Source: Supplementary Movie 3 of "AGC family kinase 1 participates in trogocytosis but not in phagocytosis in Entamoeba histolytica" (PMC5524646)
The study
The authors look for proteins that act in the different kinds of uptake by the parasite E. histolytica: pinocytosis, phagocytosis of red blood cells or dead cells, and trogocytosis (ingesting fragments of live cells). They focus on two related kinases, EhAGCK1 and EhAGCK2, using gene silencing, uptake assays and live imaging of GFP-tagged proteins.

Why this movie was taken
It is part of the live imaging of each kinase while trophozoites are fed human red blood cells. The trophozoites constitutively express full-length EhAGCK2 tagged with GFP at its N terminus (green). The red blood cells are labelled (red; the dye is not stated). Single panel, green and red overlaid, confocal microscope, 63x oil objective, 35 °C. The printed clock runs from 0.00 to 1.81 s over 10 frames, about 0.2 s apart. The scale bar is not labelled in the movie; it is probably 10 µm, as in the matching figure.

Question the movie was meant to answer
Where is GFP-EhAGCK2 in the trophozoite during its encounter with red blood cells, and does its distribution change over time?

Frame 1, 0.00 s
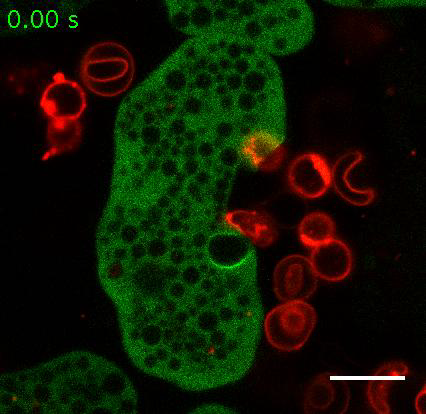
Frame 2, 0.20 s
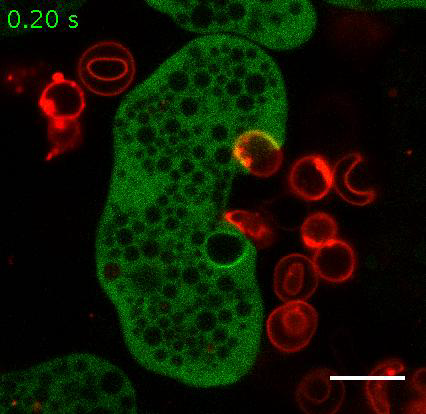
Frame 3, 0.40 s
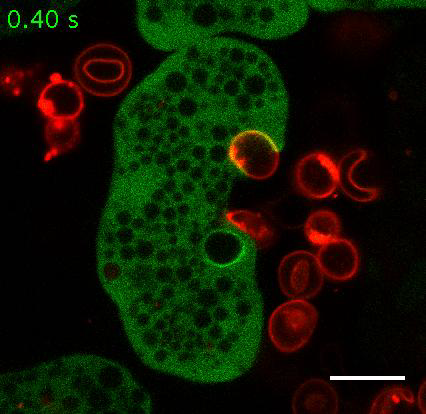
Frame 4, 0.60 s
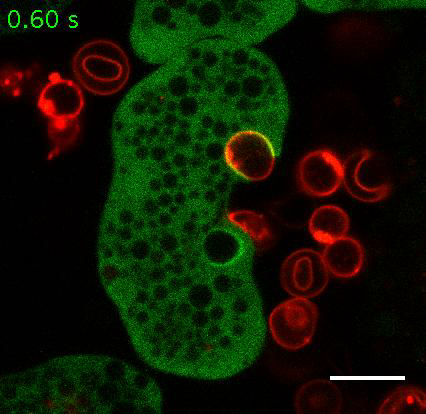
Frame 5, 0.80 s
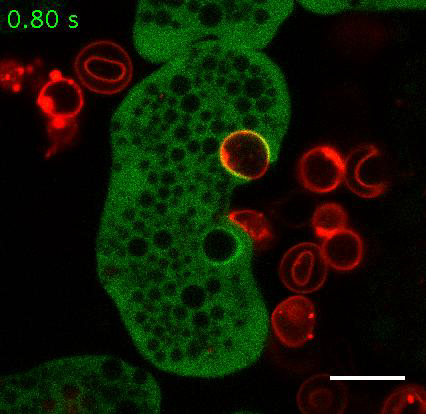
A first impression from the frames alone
A compartment without labelled prey goes through an EhAGCK2 coat, closure and uncoating sequence. Seen: in frame 1 the vacuole carries a strong EhAGCK2 line with a break where the lumen meets the cell surface. The break has closed by frame 3. The coat retreats to the surface-facing arc in frames 3-5 and is only a haze by frame 6, while the erythrocyte cup line persists or grows, so bleaching is not the cause. Inference: this is a macropinosome-like compartment or a cup closed on fluid. The kinase cycle would then depend on forming and sealing a large uptake membrane, and labelled solid prey would not be needed. A pale or unlabelled meal is not excluded.

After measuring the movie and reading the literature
Kinase briefly coats a likely fluid-filled gulp
Next to a red blood cell being eaten, one amoeba closes one pocket with no visible prey in it, and the kinase EhAGCK2 on this pocket shifts to the surface side and then fades, which fits what the same paper already shows for fluid drinking and dead-cell eating.

What cannot be tested comes first. The movie has no fluid dye, no transmitted light and no z-stack, so neither the content of the vacuole nor the final loss of its coat can be proved. Everything below rests on one vacuole in one cell.

Entamoeba histolytica drinks medium and eats cells through cups that close into vacuoles. This movie was made to show the kinase EhAGCK2 on a cup around a labelled erythrocyte. A second, dark vacuole at the same flank goes through a similar sequence.

Much of the observation holds. In frame 1 the vacuole is ringed by green except at the cell surface, where green along rays through the mouth is 31 grey levels and 3 px thick; by frame 3 it is about 100 and 14-15 px. The coat starts strongest on the lower side, at about 3.1 times cytoplasm. By frame 4 the surface side has doubled to 2.8 while inner sectors have fallen. The lumen has little red signal. Steady cytoplasm makes bleaching unlikely.

One part does not hold as written. The coat is not just a haze by frame 6: the whole-ring peak has fallen only from 2.00 to 1.83. It reaches the range of ordinary vacuoles only in frames 9-10, when the vacuole also shrinks and blurs. Also, the erythrocyte coat 'grows' mainly by covering more of its prey; its basal sectors do not brighten.

The best explanation, about 75%, is a macropinosome sealing on fluid. A cup that began on the adjoining tapered erythrocyte, unlabelled prey, or movement through focus remain possible.

The source paper already reports the biology. EhAGCK2 is on dextran-filled pinocytic vesicles and leaves rapidly after closure (Fig. 5b). Loss from the base towards the closing side is stated and drawn for a dead-cell phagosome (Supplementary Fig. 18), which Movie 7 also shows. Silencing EhAGCK2 reduces dextran uptake. So the paper had already shown, with a better experiment, that labelled solid prey is not needed. Fig. 6d prints this vacuole unmarked. No prey-free repeat was found in 0 of 3 other movies opened.

What is left is small: in one pair of neighbouring compartments, one loses coat while the other is still being coated. Whether each compartment's own closure sets that timing is untested. The printed seconds deserve caution: Movie 7 would need edges moving at about 30 µm/s, and another montage shows erythrocyte uptake over about half a minute.

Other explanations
1) A cup begun on the adjoining tapered erythrocyte that closed on fluid without it (about 10%). For: the red cell lies at the mouth in frame 1 and stays outside. Against: no frame shows it inside; earlier frames do not exist.
2) Unlabelled prey, ghost or fragment (about 5%). Against: clearly imaged outside erythrocytes have labelled rims, and lumen red is low. Not excluded without transmitted light.
3) Vacuole moving through the focal plane gives the whole change (about 10%). For: area, edge slope and whole-ring peak fall together in frames 7-10. Against: in frames 1-4 the surface arc doubles while inner sectors fall, with area down only 7%.
4) Bleaching: unlikely, cytoplasm is steady and the 225° sector of the erythrocyte ring rises from 1.64 to 2.76 by frame 6.
5) Clock caveat, not a rival for the sequence: in Movie 7 the outline advances up to 28 px (about 4.6 µm) in one 0.154 s step, about 30 µm/s, and Supp. Fig. 11 shows erythrocyte uptake over about 30 s on its own clock. Minutes printed as seconds is an untested inference.

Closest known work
Nearest: PMC5524646 (source, opened), same protein and same coat-closure-loss on a dextran-filled vesicle. Left as new: only one more, larger, undyed example beside erythrocytes. PMC11642994 (opened) restates that EhAGCK2 acts in phagocytosis, trogocytosis and pinocytosis and is transiently present at uptake sites; it is biochemistry. PMC9173640 (opened): PI kinase-EhGEF2-EhRho5 in E. histolytica macropinocytosis; no EhAGCK2 in the passages read. PMC9122207 (opened only through a term search with no match). PMC4310286 and PMC8355319 (search listing only): PI3K products on forming macropinosomes in other cells.

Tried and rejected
Labelled prey in the lumen was rejected with the red channel. Bleaching was judged unlikely; my first reading that the erythrocyte coat 'rises' was narrowed, because the rise is mainly coverage. A first ring measurement had too narrow a window and an integer bug; replaced (then 18). Whole-cell outline tracking failed at frame 10 of the main movie because neighbours merged. A possible green ring at the top of Movie 5 frame 1 was too brief to count. The Methods wording on frame interval could not be retrieved.

